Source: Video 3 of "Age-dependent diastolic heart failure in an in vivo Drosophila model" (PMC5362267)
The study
The authors film the hearts of intact, unanaesthetised adult Drosophila glued to a coverslip, and test how heart function changes with age and what potassium channel genes do in it. sandman (CG8713) encodes a two-pore potassium channel subunit; the mutant is a small deletion that also removes most of the neighbouring gene CG8712.

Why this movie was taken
To see sarcomeres directly in the living heart. A GFP protein trap of α-actinin (CC01961) labels z-lines; it marks the z-lines of all muscles, shown here in greyscale. Upper panel: wild-type female; lower panel: sandman mutant female; both 30 days old. The view is the dorsal side of the left and right cardiomyocyte pair just behind the ostial valves of the second heart chamber. 40x objective, blue excitation, captured at 60 frames per second, shown in real time; no clock is printed. The µm marks at the left appear to be a ruler measured from the bottom of each panel (about 4 pixels per µm).

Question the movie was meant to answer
How do the z-lines of the paired cardiomyocytes move over time in each genotype, and how do the movements within each heart relate to one another?

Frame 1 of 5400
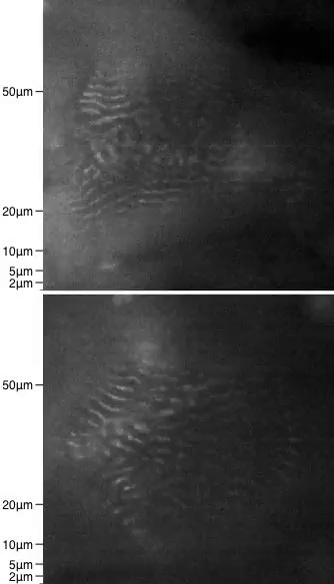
The fly heart is a tube pumping hemolymph, its wall built from paired left and right cardiomyocytes that meet along the midline. Flies lack coronary vessels and the beat is myogenic: depolarisation admits calcium, myosin pulls actin toward the sarcomere centre, and neighbouring z-lines, where α-actinin anchors actin, draw together before relaxation separates them. In healthy hearts, electrical coupling makes the pair contract nearly as one. Two-pore potassium channels typically pass a leak current that stabilises resting potential and helps repolarisation, so losing sandman could make the membrane more excitable or delay relaxation. Because the deletion also removes most of CG8712, this comparison alone cannot assign a defect to sandman. The test is whether z-lines across each heart shorten and recover together.

At 30 days, both hearts retain striated myofibrils. α-actinin-GFP marks short, wavy z-lines, roughly 2 µm apart in the wild-type upper flank and nearer 3 µm in the mutant by the ruler; many lie along the presumed heart axis, implying largely circumferential fibrils that would narrow the tube. In the mutant, z-lines tilt differently on either side of the field's middle, perhaps where the two cells meet. Gaps and blur may simply reflect the curved wall leaving focus. One frame cannot distinguish systole from diastole, or show whether either heart beats rhythmically.

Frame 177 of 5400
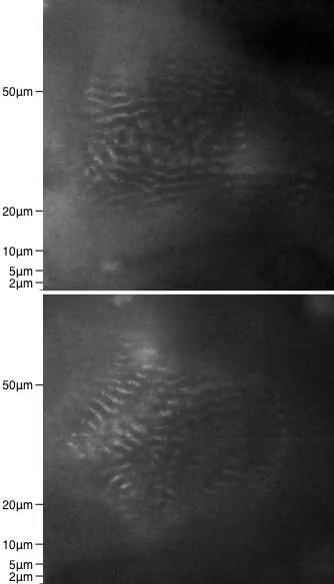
The wild-type cardiomyocyte pair beats as a unit. Z-lines on its upper and lower flanks move apart and together in mirror image (correlation about -0.9), as expected when circumferential sarcomeres in both cells shorten and re-extend together. The heart is mostly caught narrow or half open and spreads fully only once, about 1.7 s in, when upper spacing reaches about 3.2 µm against about 2.1 µm when most packed. In the current frame both flanks are drawn in. Z-lines newly visible along the dorsal wall probably came into focus as the wall moved, rather than forming anew.

The mutant pair also beats at first. For a little over 2 s its two flanks swing outward and inward together, as tightly mirrored as in wild type, but the swings fade, and by the current frame both cells remain mostly drawn in. Shrinking re-extension suggests that each relaxation is cut short, perhaps by calcium left over from the last contraction or by incomplete repolarisation, though tilt adds to the shape change. Moments 0.15 s apart are still too sparse to establish the beat rate.

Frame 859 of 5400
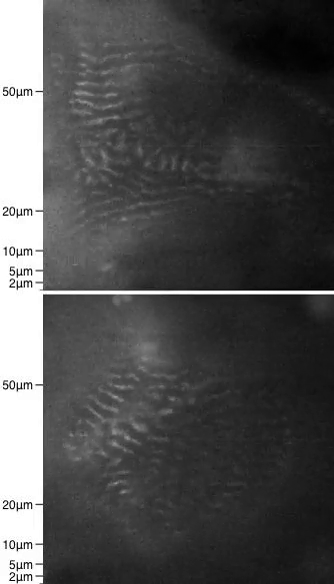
The mutant heart goes from beating to a long, incomplete systole. From about 3 to 7 s and again from 8 to 11 s both cells stay drawn in, with upper-cell spacing near 2.85 µm, interrupted only by two openings of a fraction of a second. The contracted wall is not still: patches of z-lines quiver by 0.15-0.2 µm, in step with near neighbours but not with the opposite cell. This resembles fibrillation, with local groups of sarcomeres activated separately. At 11.4 s the wall lets go, upper spacing lengthens to about 3.2 µm, z-lines appear further along the tube, and the heart rests open for about a second. Both cells then start beating together again. Failure to end contraction, probably through poor repolarisation, fits better than a passive push.

The wild-type pair keeps beating with its flanks mirrored and pauses in full diastole for about a second at 9.3 s, upper spacing reaching about 3.3-3.5 µm. From 13 s it rests at an intermediate width of about 2.5 µm and is widening by the current frame. Its pauses are thus relaxed or partly relaxed, without the mutant's quiver.

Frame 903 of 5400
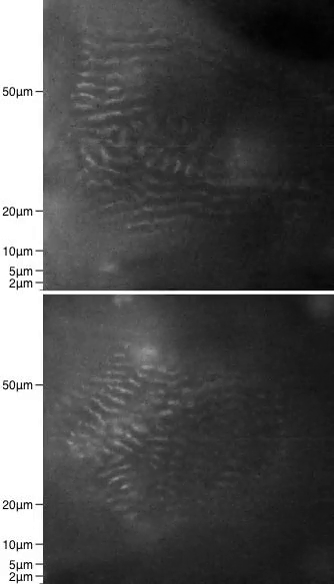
The wild-type heart is still relaxing and refills slowly. In roughly a third of a second the upper-flank z-lines move about 5 µm further from the midline while the lower flank moves outward by a smaller amount. Inner z-lines barely shift and upper spacing rises, so displacement adds up along the fibre as sarcomeres lengthen in series. Both cells then stay broad, with only a slight retreat. This points to shared calcium decline and refilling across the pair.

In the mutant, both cells are beating after their open rest. Upper-cell z-lines crowd, spread and crowd again within 0.7 s, and through this run of beats the lower-cell z-lines move in mirror image (correlation about -0.8), so the stroke narrows and widens the tube across both cells. The lower cell's z-lines also curve and tilt, which makes its spacing harder to read. Coupling between the mutant's cells therefore still works here; what set the earlier contracted phase apart was that its small movements were not shared.

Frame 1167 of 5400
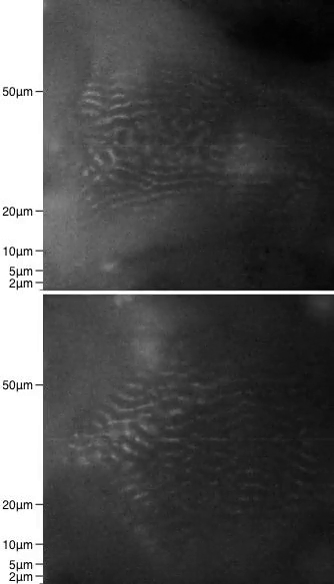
The mutant pair stops beating effectively, stays contracted, then relaxes. Its shared beats fade within the first second, and from about 15.7 to 19.1 s both cells hold a drawn-in, tilted arrangement with only a local quiver of about a quarter of a micrometre that the two cells hardly share. At 19.2 s the hold ends abruptly. Upper-cell z-lines flatten and spread from about 2.9 to 3.2 µm, the heart's far boundary lies about 5 µm further along the tube, and z-lines appear there. Sarcomeres lengthen as the outline grows, so this is relaxation rather than contraction or a pull, although the wall also changes depth. A fading run of beats that ends in a hold suggests that contractions fuse, like tetanus in other muscles.

The wild-type pair beats throughout, with one longer partly open spell around 18-18.8 s, and ends in systole with both flanks near the midline and upper spacing near 2.3 µm. Both flanks repeatedly return to similar limits, which suggests that calcium release and clearance are shared across the coupled pair, though the flanks are not always equally spread.

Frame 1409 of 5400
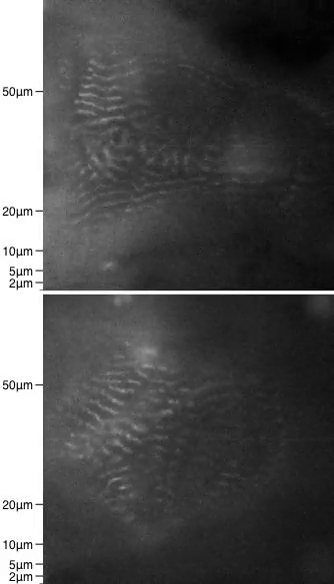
The mutant heart rests open, then starts beating again. For about 1.5 s its flattened z-lines barely move except for slow drift that all regions share, so the quiver of the contracted phase is gone and the sarcomeres are truly at rest. At about 20.8 s both cells contract, and for the next 2.6 s they beat together, the flanks moving in mirror image (correlation about -0.7) while the lower cell's arcs bend and flatten. Successive re-extensions reach less far, so the heart's lower boundary creeps inward by about 3 µm before the current frame. A rested heart can thus contract and relax briskly at first; relaxation fails progressively with repeated beats, perhaps as calcium or depolarisation builds up.

The wild-type pair also beats through the interval and is caught briefly broad near 22 s, with upper spacing about 3 µm, before shortening again to about 2.4 µm. Its flanks mostly move together, though one sometimes lags the other, so coupling probably keeps the cells close in time rather than exactly synchronous.

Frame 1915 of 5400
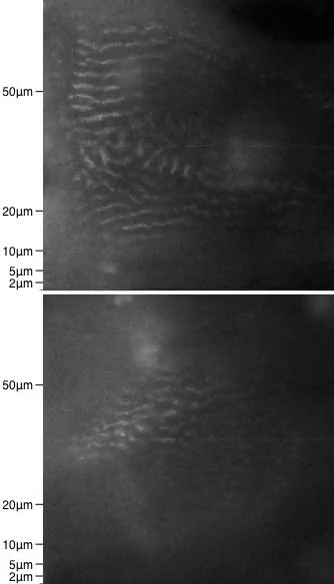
The mutant heart stays in systole for about eight seconds. Once its beats have faded, both cells remain drawn in from about 24 s until just before the current frame, with upper spacing near 2.9 µm. Patches within each cell keep quivering by about 0.2 µm, and the two cells share little of this motion. Small uncoordinated movement on a contracted wall is what fibrillation would look like at the sarcomere level, and it would pump little hemolymph. The current frame catches the hold breaking: upper z-lines flatten and tip toward the middle while lower-cell ones leave focus rather than disappearing, so the wall is moving in depth as it begins to let go.

The wild-type pair keeps beating, with its flanks largely mirrored, while a slower movement is superimposed for several seconds. The heart's surroundings shift at the same time, so the body is probably pushing or tilting the heart. By the current frame it has returned to diastole, upper spacing about 3.2 µm, with inner z-lines barely displaced, as expected when sarcomeres lengthen in series.

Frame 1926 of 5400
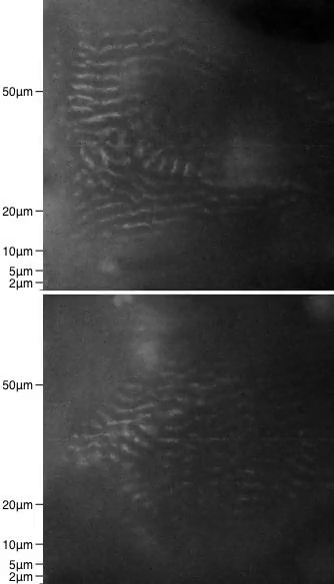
The mutant heart completes its release within about 0.2 s. Upper-cell z-lines lie flatter and their spacing grows from roughly 2.7 to 3.1 µm, while the lower cell's z-lines reappear and others come into view further along the tube as the outline widens. This is far too fast for sarcomere assembly; these z-lines had merely left focus as the wall moved. The new arrangement matches the open rests seen twice before, so both cells have relaxed together after their long contraction, although a change in depth or tilt exaggerates it. That several seconds of systole end in a fraction of a second suggests that calcium clearance itself can be quick once the cells repolarise.

The wild-type pair stays in diastole, both flanks keeping their broad spacing to within about 1 µm. Its fibres thus rest briefly at full length, consistent with shared low calcium before the next beat.

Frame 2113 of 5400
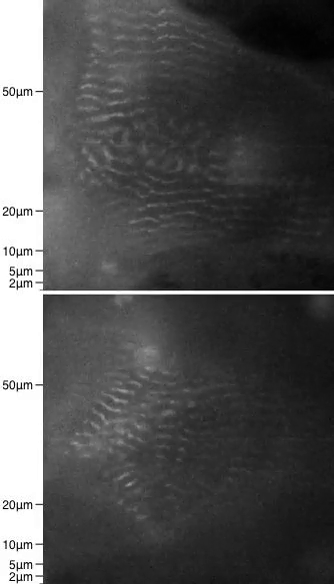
The wild-type pair contracts and re-extends together while a slower tilt or push comes and goes. Both flanks are narrow about a second before the current frame, then spread within half a second. The upper flank's outermost visible z-lines are now about 5 µm further out than in the previous frame, but its trackable z-lines hardly shift or change spacing. More wall has therefore probably come into view, rather than sarcomeres stretching beyond diastolic length. Midline z-lines also change pattern and the heart's edge moves, as in an earlier half-second shift, so abdominal movement remains a likely cause.

The mutant heart rests open for about 2.7 s. Its regions share only slow drift and one brief distortion, and upper spacing stays near 3.2 µm, so its sarcomeres can remain relaxed longer than the wild type's usual pause of about a second. Near 35 s it begins to contract again: both cells tighten, reopen for an instant, and by the current frame have tightened once more, upper spacing falling from about 3.2 to 2.6 µm as z-lines far along the tube draw in. Long diastole after long systole suggests that triggering pauses as well as that contraction is slow to end.

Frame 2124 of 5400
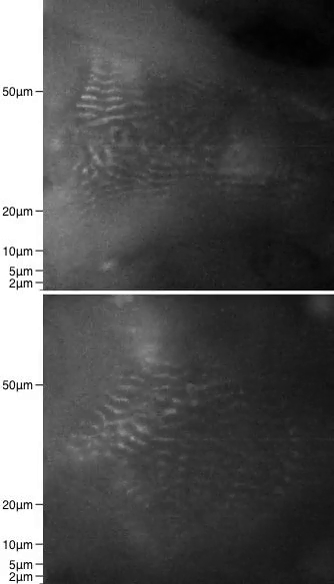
The wild-type pair has gone from diastole to systole within 0.18 s. Sarcomeres shorten by about a quarter in both cells: z-line spacing falls from roughly 2.9 to 2.2 µm on the upper flank and from about 3 to 2.2 µm on the lower. The outermost visible z-lines of both flanks now lie about 9-10 µm nearer the midline, where landmarks shift only about 1 µm, so drift or an abdominal push cannot explain it. Such quick, symmetric shortening fits near-simultaneous depolarisation and calcium entry across the coupled pair. Part of the wall blurs, probably moving in depth, so some outer z-lines may have left view and exaggerated the displacement.

The mutant moves the opposite way. From the contraction that ended its open rest, its upper-cell sarcomeres partly re-extend, spacing growing from about 2.6 to 3.1 µm, while faint z-lines appear further along the tube and lower-cell ones fade from focus. The first beats after a rest therefore still relax quickly, though tilt of the wall adds to the change and so short an interval cannot show rhythm.

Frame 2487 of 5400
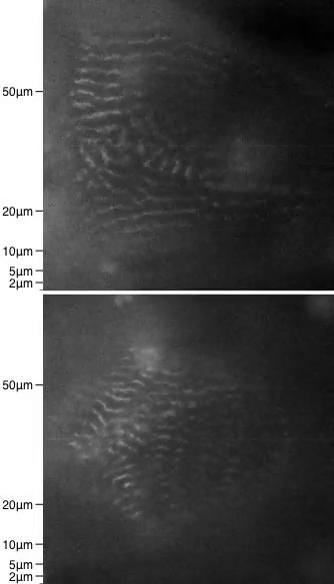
The wild-type pair beats for about five seconds, then pauses in diastole. Its flanks move in strongly mirrored fashion (correlation about -0.85) while it is caught narrow or intermediate. At 40.5 s both cells re-extend and hold for about 0.9 s with hardly any movement. Upper-flank spacing recovers from roughly 2.2 to 3.3-3.5 µm and the lower flank's to about 3.3 µm, while midline landmarks move little. This fits complete calcium clearance in both cells and a short gap in triggering.

The mutant repeats its earlier sequence. After the open rest both cells beat together for about three seconds, their flanks mirrored (about -0.9), while the heart's lower boundary draws in and each re-extension falls short of the last. By 39 s effective beating has stopped and both cells stay drawn in for about two seconds with a quiver near 0.2 µm, only weakly shared between them. The lower cell's arcs come and go partly through tilt. In the current frame the wall has begun to loosen. The recurring order of rest, beats and failing relaxation points to a cumulative process within the cells rather than a random disturbance.

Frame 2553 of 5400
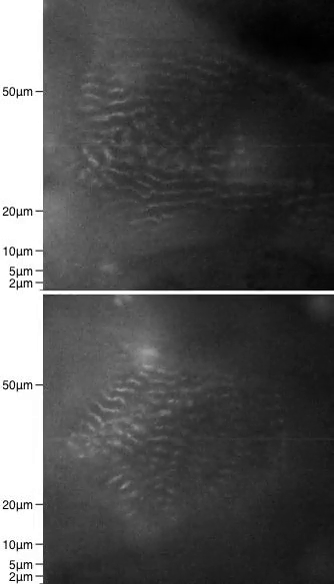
The mutant heart briefly relaxes in both cells, then contracts and stays tight. Within about 0.2 s its upper-cell z-lines flatten and spread from roughly 2.9 to 3.25 µm, while lower-cell z-lines extend outward and others appear further along the tube. Upper spacing tightens again over the next 0.4 s and then barely changes through the last half second. Unlike the longer open rests, this release is not followed by a run of large beats, so the cells go almost straight back into sustained contraction. One escape from systole that fails at once fits incomplete recovery of the membrane or of calcium stores, possibly from weakened repolarisation, although tilt adds to the shape change.

Meanwhile the wild-type pair leaves its pause and shortens, partly re-extends, then shortens again, the two narrow moments lying about 0.4 s apart. Both flanks move together, and upper spacing falls from roughly 3.3 to about 2.4 µm before partly recovering. Both flanks then stay intermediate, so refilling is incomplete, although another beat may fall between samples.

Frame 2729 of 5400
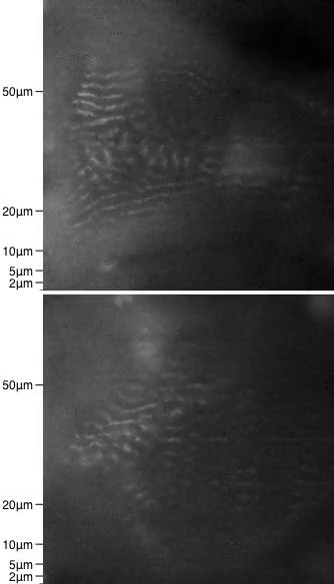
The mutant heart stays contracted and then releases. For about 2.8 s its upper-cell z-lines keep nearly the same tilted, stacked arrangement, with a small quiver that the opposite cell does not share. No larger beat is seen, even at moments 0.15 s apart. At the very end the upper z-lines flatten and sink toward the middle, spacing grows to over 3 µm, the lower-cell stack fades, and the lower cell's edge and faint z-lines lie further out. Both cells therefore relax together although they had not been moving together, which suggests that the end of contraction, like its start, spreads across the pair. Weakened repolarisation could prolong systole this way, although depth movement contributes to the change in shape.

The wild-type pair meanwhile narrows, reaches full diastole within half a second, then narrows by the next sample, blurring in part. By the current frame, its lower-flank z-lines reach outward at the end nearer the well-focused upper flank but remain drawn in further along the tube. Relaxation may be uneven along that cell, though tilt could do the same.

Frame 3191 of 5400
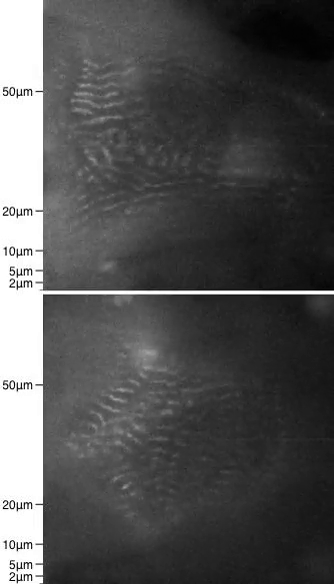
The mutant heart goes through another full cycle. It rests open for about 1.6 s, interrupted by one brief contraction near 46.7 s. From about 47.2 s both cells then beat together for two and a half seconds, flanks mirrored, while the lower boundary creeps inward and the upper z-lines settle into a steep stack. By 50 s the beats have faded into a contracted hold, which lasts to the current frame apart from a single beat near 52.7 s, with only small local quivering between. Tension thus builds beat by beat rather than in one slow contraction, as expected if each beat begins before the last has been cleared, probably because repolarisation or calcium removal is weak.

The wild-type pair alternates between narrow and broad states, the upper flank reaching several micrometres further out at its broadest with spacing near 3 µm. Its surroundings also shift, so a push or tilt probably adds to diastole. For the last 0.8 s it pauses at an intermediate width, upper spacing about 2.5 µm, and its z-lines hardly move. A still, partly relaxed pause differs from the mutant's quivering hold.

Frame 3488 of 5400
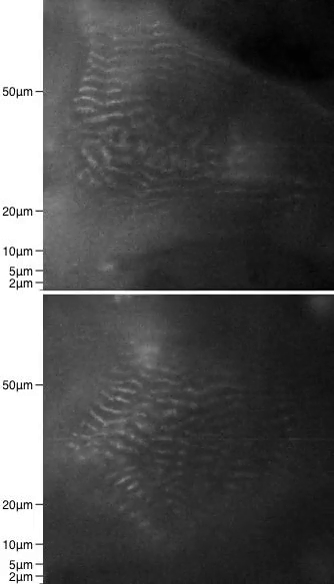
The mutant heart holds its contraction, relaxes across both cardiomyocytes, then contracts briefly. Its z-lines keep nearly the same tilted, stacked pattern for about 3.5 s, with spacing near 2.85 µm and a local quiver of 0.15-0.2 µm unshared between the cells. At 56.9 s upper-cell z-lines flatten and spread to roughly 3.2 µm apart, and z-lines extend outward on both flanks and further along the tube. The heart rests open for about a second, and in the current frame both cells have tightened again to about 2.8 µm. Sarcomeres in both cells can therefore lengthen fully and together once systole ends; what is abnormal is how long it takes to end. That fits weakened repolarisation or slow calcium clearance.

The wild-type pair stays paused at first, then resumes beating, and its flanks later move less symmetrically. The lower spreads first, both then pack, and finally the upper reaches about 9 µm further out than in the previous frame while outer lower z-lines fade. Upper spacing grows only modestly and the neighbouring body edge shifts too, so diastole probably combines with a roll or abdominal push.

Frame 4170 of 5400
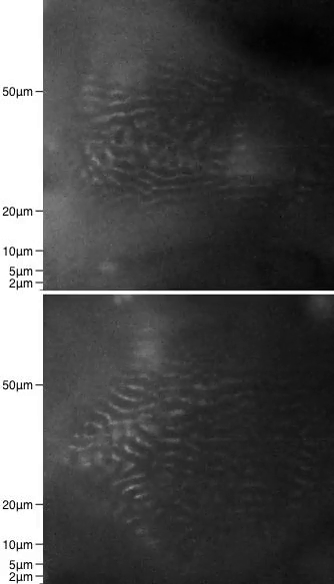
The mutant heart completes a cycle and opens again. Its open rest is broken by a brief contraction, then from about 59.5 s both cells beat together for three seconds with strongly mirrored flanks (correlation about -0.9), and the lower boundary draws in by more than 3 µm as re-extension fails. From about 63 to 68.3 s the heart is contracted, moving by only about 0.2 µm and with the two cells weakly related. At 68.4 s it lets go, and in the current frame it is resting open: upper spacing about 3.2 µm, lower-cell arcs prominent and z-lines visible far down the tube. The same order of events has now recurred several times, which argues for an oscillation in excitability. Beats may load the cells with calcium or depolarise them until contractions fuse, with recovery possible only after triggering pauses.

The wild-type pair beats throughout. It reaches a shared broad state around 62 s and again briefly near 67.4 s, so the earlier asymmetry was temporary, and otherwise alternates between narrow and intermediate. Its narrow moments keep changing rather than persisting, so it shows nothing like the mutant's long systole.

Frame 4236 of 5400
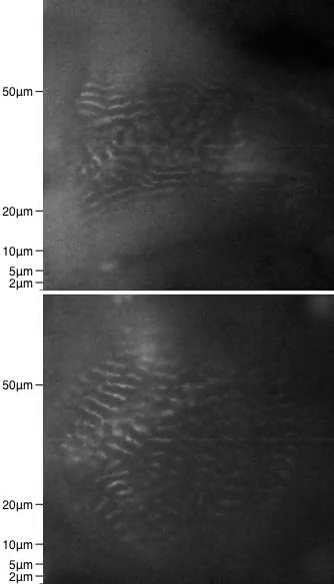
The mutant heart ends its open rest and begins a new run of beats. Its upper-cell sarcomeres shorten within 0.2 s as z-lines tilt and the lower-cell arcs draw inward; they lengthen again almost fully, shorten a second time, then keep cycling with smaller re-extension. Both cells take part, their flanks moving in mirror image. Calcium release and clearance can thus cycle quickly just after a rest, so the long contractions are not due to sarcomeres that are always slow to relax. Upper-cell z-lines now reach further out, while those far along the tube stay about 4 µm nearer than in the previous frame, so relaxation is already incomplete along the tube. Unsynchronised repolarisation could cause this, as could tilt.

The wild-type flanks move together, correlation about -0.95 between opposite sides. The lower flank is seen to move outward twice, about 0.7 s apart, with narrower samples between, and other beats may fall between them. Both times its z-lines extend at one end while the upper flank further along draws in or fades, suggesting a wave travelling along the tube, or a roll mixed with relaxation.

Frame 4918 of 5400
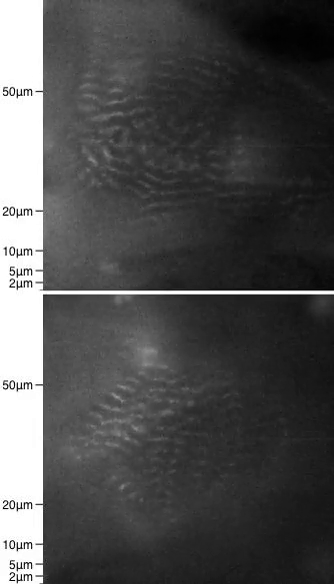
The mutant heart passes through a further cycle. Its beats fade by about 73.5 s while the outline narrows by about 3 µm, and it holds contracted for some two seconds. It opens for only about a second around 77 s, and the run of beats that follows is weaker and shorter, with opposite flanks mirrored less tightly (correlation about -0.7). From about 80 s to the current frame both cells are contracted again and quiver locally. A short rest followed by a poor run of beats fits incomplete recovery of the membrane or of calcium handling, though this is one comparison.

The wild-type heart still cycles between systole and diastole, with a full pause of about a second at 72 s, upper spacing about 3.5 µm, and shorter ones later. By the current frame, lower-flank z-lines at the well-focused end have drawn in, while further along the tube both flanks lie about 4-5 µm further out than in the previous frame. A simple roll would shift both flanks the same way, so this favours contraction travelling along the tube; end-to-end tilt could still contribute. In other wild-type flies of this study, contraction visibly travels as a peristaltic wave that reverses direction.

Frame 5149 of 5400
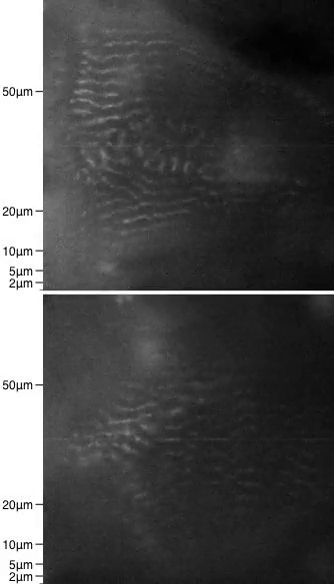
The mutant heart stays contracted, then relaxes in both cells. For about 3.6 s it keeps nearly the same tilted, stacked upper-cell z-lines, spacing about 2.9 µm, and the only movement is a quiver of less than 0.2 µm that the two cells do not share. At the end the upper z-lines flatten and sink about 4 µm toward the middle, the lower stack fades, and z-lines appear further along the tube. Over the same time the wild-type pair goes from narrow to broad, narrow, partly open, narrow and broad again. The contrast supports prolonged systole in the mutant, probably from poor repolarisation or slow calcium clearance. In flies lacking the KCNQ or hERG-type potassium channels, bursts of action potentials drive fibrillatory contractions [PMC5459509], so a similar membrane instability is plausible here. Tissue beside the mutant heart also blurs, so depth movement exaggerates its release.

In the partly open wild-type sample, the lower flank has spread while the upper is still drawn in, suggesting imperfect synchrony or a roll. By now both flanks have re-extended, the upper by roughly 8 µm.

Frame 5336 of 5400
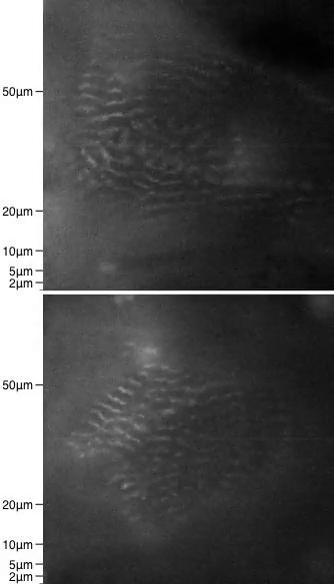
The mutant heart rests open, then contracts. For nearly three seconds it shows almost the same flattened upper-cell z-lines spread to about 3.2 µm, with z-lines far along the tube; lower-cell z-lines sharpen gradually. Its regions move hardly at all apart from shared drift until about 87.7 s, when two brief contractions interrupt the rest. Finally the upper z-lines swing into a steep stack at roughly 2.8 µm, lower-cell ones move a couple of micrometres toward the middle and those far along the tube fade or draw in. Both cells seem to join one contraction, though the wall also tilts. A long diastole after each long systole suggests that triggering pauses before it restarts, so poor repolarisation alone may not explain the cycle.

The wild-type pair also pauses, staying broad and almost still for about two seconds, with upper spacing near 3 µm and reaching about 3.3 µm at the end, so rests in diastole are not unique to the mutant. It then narrows on both flanks. By now z-lines further along the tube are reappearing while the well-focused end stays drawn in, suggesting uneven relaxation along the tube or a tilt.

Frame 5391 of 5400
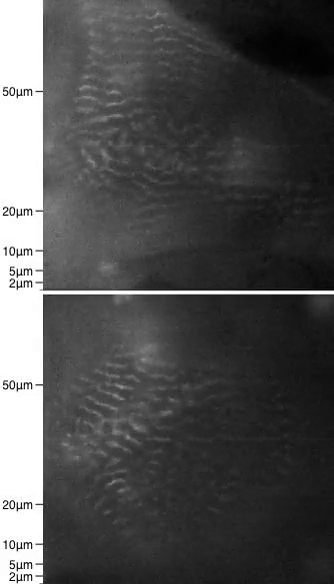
The mutant heart is beating again after its long rest, with both cells taking part. Within about 0.3 s its upper-cell z-lines flatten out of the steep stack and spread from roughly 2.8 to about 3 µm, while lower-cell arcs become clearer; through the remaining 0.6 s the wall keeps shifting, upper and lower flanks moving outward and inward in mirror image (correlation about -0.8). It does not return to the open resting arrangement: z-lines far along the tube stay drawn in, and the upper cell's stack stands taller. Contraction and relaxation are thus prompt and shared at the start of a run, so sustained systole must develop with repeated activation. This favours a cumulative failure to repolarise or clear calcium over permanently slow relaxation.

In the wild-type heart, both flanks also move in mirror image (about -0.9) through several beats, with upper spacing near 2.7-2.8 µm by the end. In single moments one flank reaches further than the other, and the body edge shifts beside the heart, so a roll, twist or travelling contraction probably adds to the beat without abolishing left-right coordination.

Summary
The fly heart is a tube narrowed by paired cardiomyocytes. Myosin draws α-actinin-anchored z-lines together, and relaxation separates them. Times assume 60 frames per second.

Over 90 s, the wild-type heart beats almost continuously and pauses for up to about two seconds in full or partial diastole (for example at 9.3, 40.5, 72 and 86 s). At 35.2-35.4 s, spacing in both cells falls from about 2.9 to 2.2 µm within 0.18 s; at full rest it reaches 3.3-3.5 µm. Body pushes and rolls add to the beats.

The mutant instead cycles between three phases. It rests open (upper spacing about 3.2 µm) for roughly 1-3 s, then beats in both cells for 2-4 s with each re-extension smaller than the last, then stays contracted (about 2.8-2.9 µm) for 2-8 s before letting go abruptly. Eight open rests begin 8-13 s apart, from 11.4 to 85.8 s, and fill less than a fifth of the movie. In the contracted phase, patches of sarcomeres quiver by about 0.15-0.25 µm without the two cells moving together. This resembles fused, fibrillatory systole. Poor repolarisation or calcium build-up could cause it, but the movie reports neither.

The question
In wild type, z-lines of the two cells mostly approach and separate together: the flanks move in mirror image (correlation about -0.7 overall and -0.9 in many stretches), although a roll or a wave along the tube sometimes makes them differ (frames 3488, 4918). In the mutant, coordination depends on phase. During every run of beats the flanks mirror each other (-0.7 to -0.9), so the cells are still coupled. During the contracted holds this relation almost disappears (about -0.4 to +0.15), while near neighbours remain partly correlated. At open rest there is only shared drift. The defect is therefore in ending contraction and in keeping small movements coordinated once contracted, not in a constant loss of coupling. Moments 0.15 s apart cannot give beat rate or quiver frequency, and wall tilt and depth distort spacing. One fly per genotype, and a deletion that also removes most of CG8712, prevent assigning the difference to sandman.

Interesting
1. The mutant's relaxation fails progressively within each run of beats (20.9-23.5, 35.4-39, 59.5-63 s), as if contractions fuse. Calcium may accumulate, or the membrane may depolarise further with each beat; bursts of action potentials underlie fibrillatory contraction in flies lacking other potassium channels [PMC5459509]. Confidence is high that the sequence recurs, low about mechanism. Simultaneous voltage and calcium recording would separate these, and separate rescue of sandman and CG8712 would identify the gene.

2. The contracted mutant wall quivers locally. Separate activation of small groups of myofibrils, or passive jostling between them, could do this. The quiver exceeds the residual movement of the open rest, so confidence is moderate to high that it is real. Fast calcium imaging of single cells would show whether local calcium waves match it.

3. Wild-type movement sometimes differs along the tube (frames 4236, 4918). This could be a peristaltic wave, as seen in other flies of this study, or end-to-end tilt. Confidence is low to moderate. Kymographs at several positions from every recorded frame would decide.

